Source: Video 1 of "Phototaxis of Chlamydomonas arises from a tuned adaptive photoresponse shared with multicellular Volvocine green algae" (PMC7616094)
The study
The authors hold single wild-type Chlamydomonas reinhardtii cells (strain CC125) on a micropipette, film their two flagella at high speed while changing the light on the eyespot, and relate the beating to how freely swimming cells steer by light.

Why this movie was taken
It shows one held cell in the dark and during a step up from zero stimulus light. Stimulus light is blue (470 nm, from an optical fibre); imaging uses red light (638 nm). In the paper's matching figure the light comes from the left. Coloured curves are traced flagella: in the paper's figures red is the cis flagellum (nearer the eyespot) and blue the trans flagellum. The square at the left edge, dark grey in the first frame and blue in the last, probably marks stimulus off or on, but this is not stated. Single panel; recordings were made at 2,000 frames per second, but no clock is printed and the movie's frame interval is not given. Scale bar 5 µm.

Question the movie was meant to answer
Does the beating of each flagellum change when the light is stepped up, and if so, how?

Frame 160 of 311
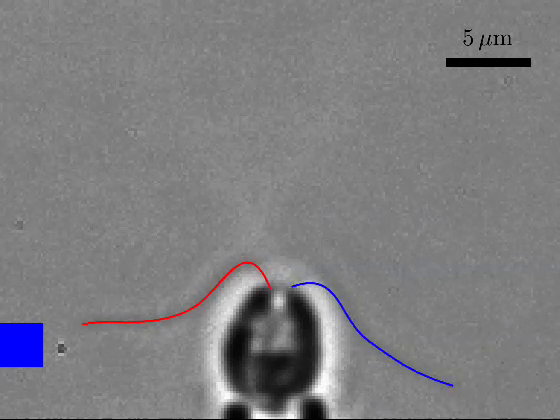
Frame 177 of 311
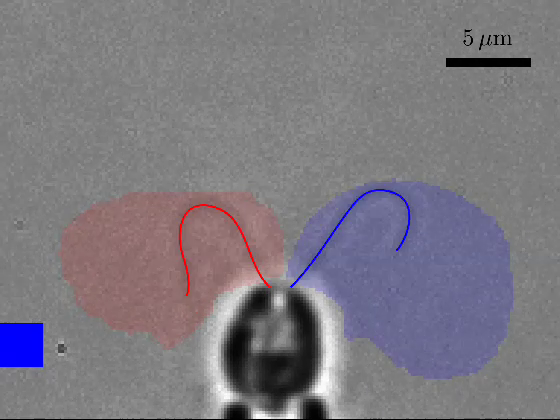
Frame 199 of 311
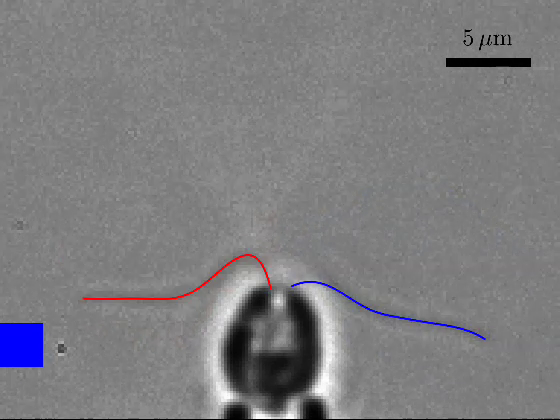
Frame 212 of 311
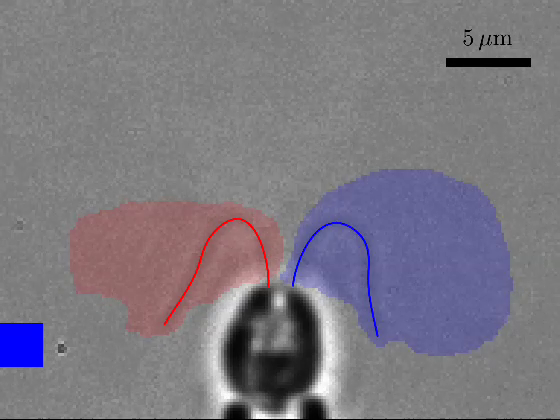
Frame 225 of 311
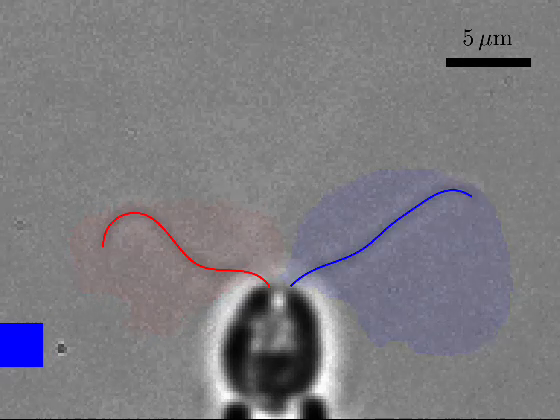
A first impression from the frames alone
Opposite forward-reach response to the light step: it reverses the dark cis-trans order, peaks in the third lit beat, then partly relaxes in constant light. Seen: in the dark and the first lit beat, the cis swept area reaches about 3 µm farther anteriorly than the trans area. In the second lit beat (frames 169-187) trans slightly exceeds cis. In the third (frames 212-225) trans crests near 6.4 µm and cis near 4.5 µm. By frames 257-265 cis leads again (about 6.2 against 5.1 µm), with the marker still on. Established: phototactic steering uses unequal cis and trans responses, and the two axonemes differ in calcium sensitivity. Inference: a rise and partial decay over about 100 ms (if every recorded frame is shown) looks like an adaptive response to the change in light, not to its level. Adaptation on this scale would suit a cell whose eyespot is swept past the light as it spins. One step in one cell cannot exclude beat-to-beat fluctuation.

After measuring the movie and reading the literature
Light briefly swaps which flagellum reaches further
In one alga given one light step, the flagellum nearer the eyespot pulled back and the other reached further forward, as the source paper reports; part of the change was lost one beat after its peak, far faster than the 0.5-1 second adaptation the paper measures, and one step cannot tell whether that loss is chance scatter or a real fast phase.

A Chlamydomonas cell steers by beating its two flagella unequally when light reaches its eyespot. This clip shows one held cell and one step from dark to blue light. No sham step or repeat exists to test the cause of what follows, and the other two movies contain no flagella.

The first reader's observation is confirmed. Before the response, cis, the flagellum nearer the eyespot, crests 2.3-3.1 µm further forward than trans in four of four beats, including the first lit one. Trans then leads by 0.7 and 1.9 µm, and cis leads again by 1.1 and 0.5 µm. All four later beats stay shifted from baseline. Nothing drifts and no frame repeats; the 50 Hz beat and Fig. 4 timing imply that every frame is shown.

The main response is in the source paper, which describes this movie: trans reaches further forward and cis contracts. The lack of change in the first lit beat fits its delay of about 28 ms.

The proposed reading is right in kind: the response is adaptive, and the paper fits its decay and frequency tuning. Its timing is wrong. Measured adaptation takes 0.5-1 s, costing about 3% per beat. Here 63% of the reach change goes in one beat and part returns in the next. Cis swept area barely recovers after the first rebound.

I favour ordinary beat-to-beat scatter, at about 60%. The paper's dark torque varies by 22 pN µm per beat against a peak response of 37, with almost no memory. I estimated torque from the drawn traces: net values run from 13 at baseline to -8, -32 and +2 pN µm. The last beat misses the adaptive model by 0.65-1.4 of the paper's scatter, depending on windowing.

Several measurements go against me. By this clip's own baseline scatter the drop is large (t = 5.6, p = 0.011, chosen after the fact). With cis windows net torque returns fully to baseline, and the jump is 3.4 clip SD. The paper's scatter pools different cells. The cis-trans lag also widens in that beat, so a timing disturbance is possible. Trans torque did not grow although its reach did, unlike the paper's schematic; interpolated traces limit this.

A fast overshoot therefore remains open, at about 18%. It was not found in the literature searched, though the older studies closest to it could not be read. The finding is real, reported in its main part, and unproven in its added relaxation claim.

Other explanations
1. Fast overshoot decaying over 20-40 ms before the slow phase, 18%. For: beat 3 is the extreme in both flagella and in net torque; the drop exceeds this clip's own scatter. Against: reach diverges again in beat 5; one step; no such phase fitted in Fig. 11.
2. A momentary change in interflagellar timing reshapes the fourth beat, 13%. For: the lag widens in that beat. Against: only two frames by fill onset, and crest timing depends on reach, so cause and effect cannot be separated.
3. The adaptive decay itself (first reader), 7%. For: reach moves toward the dark order with light on. Against: measured adaptation is about 0.5-0.9 s, costing about 3% per beat, not 63% of the change.
4. Tracing or display artefact, 2%. For: many cis frames around 237-247 are untraced, so torque there is interpolated. Against: crest, fill front and area agree, traces lie on the visible flagella in sampled frames, no drift.

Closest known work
PMC7616094 (source, opened): same movie, same opposite reach response, adaptation and tuning to body rotation; differs in a 0.5-1 s adaptation, not about 100 ms. Left as new: only the per-beat series with a drop between lit beats 3 and 4, in one cell.
Rüffer and Nultsch (its ref. 21) and Josef et al. (its ref. 26): known only through the source's description: opposite waveform changes on light steps, and long series of forward reach with tuned frequency response. Originals not read, so they may contain the per-beat course.
PMC7616081 (opened, passages): waveform and per-beat area fluctuate; no light step.
PMC3973360 (opened, passages): cis-trans phase lag and slips; no light-step reach in passages read.
PMC11098555 (opened, passages): cis sets the common beat; flow loading, not light.
PMC9700795 (opened, passages): channelrhodopsin currents and photophobic adaptation; no per-beat reach in passages read.
PMC7616084 (Gonium, not opened): related adaptive response as described in the source.

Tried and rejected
Spliced or repeated frames and drift: none found. Skipped frames: unlikely from the 50 Hz beat and Fig. 4 timing. First marker check sampled the wrong row; redone. Raw brightness beside the traces gave no independent crest position. Adaptive model over a range of delays and rise times does not reproduce the reach drop or the torque drop. My torque estimate depends on how beats are windowed and on interpolated traces, so it weakens or strengthens the scatter reading by choice of window; both are reported. Searches for a fast overshoot found no matching paper.

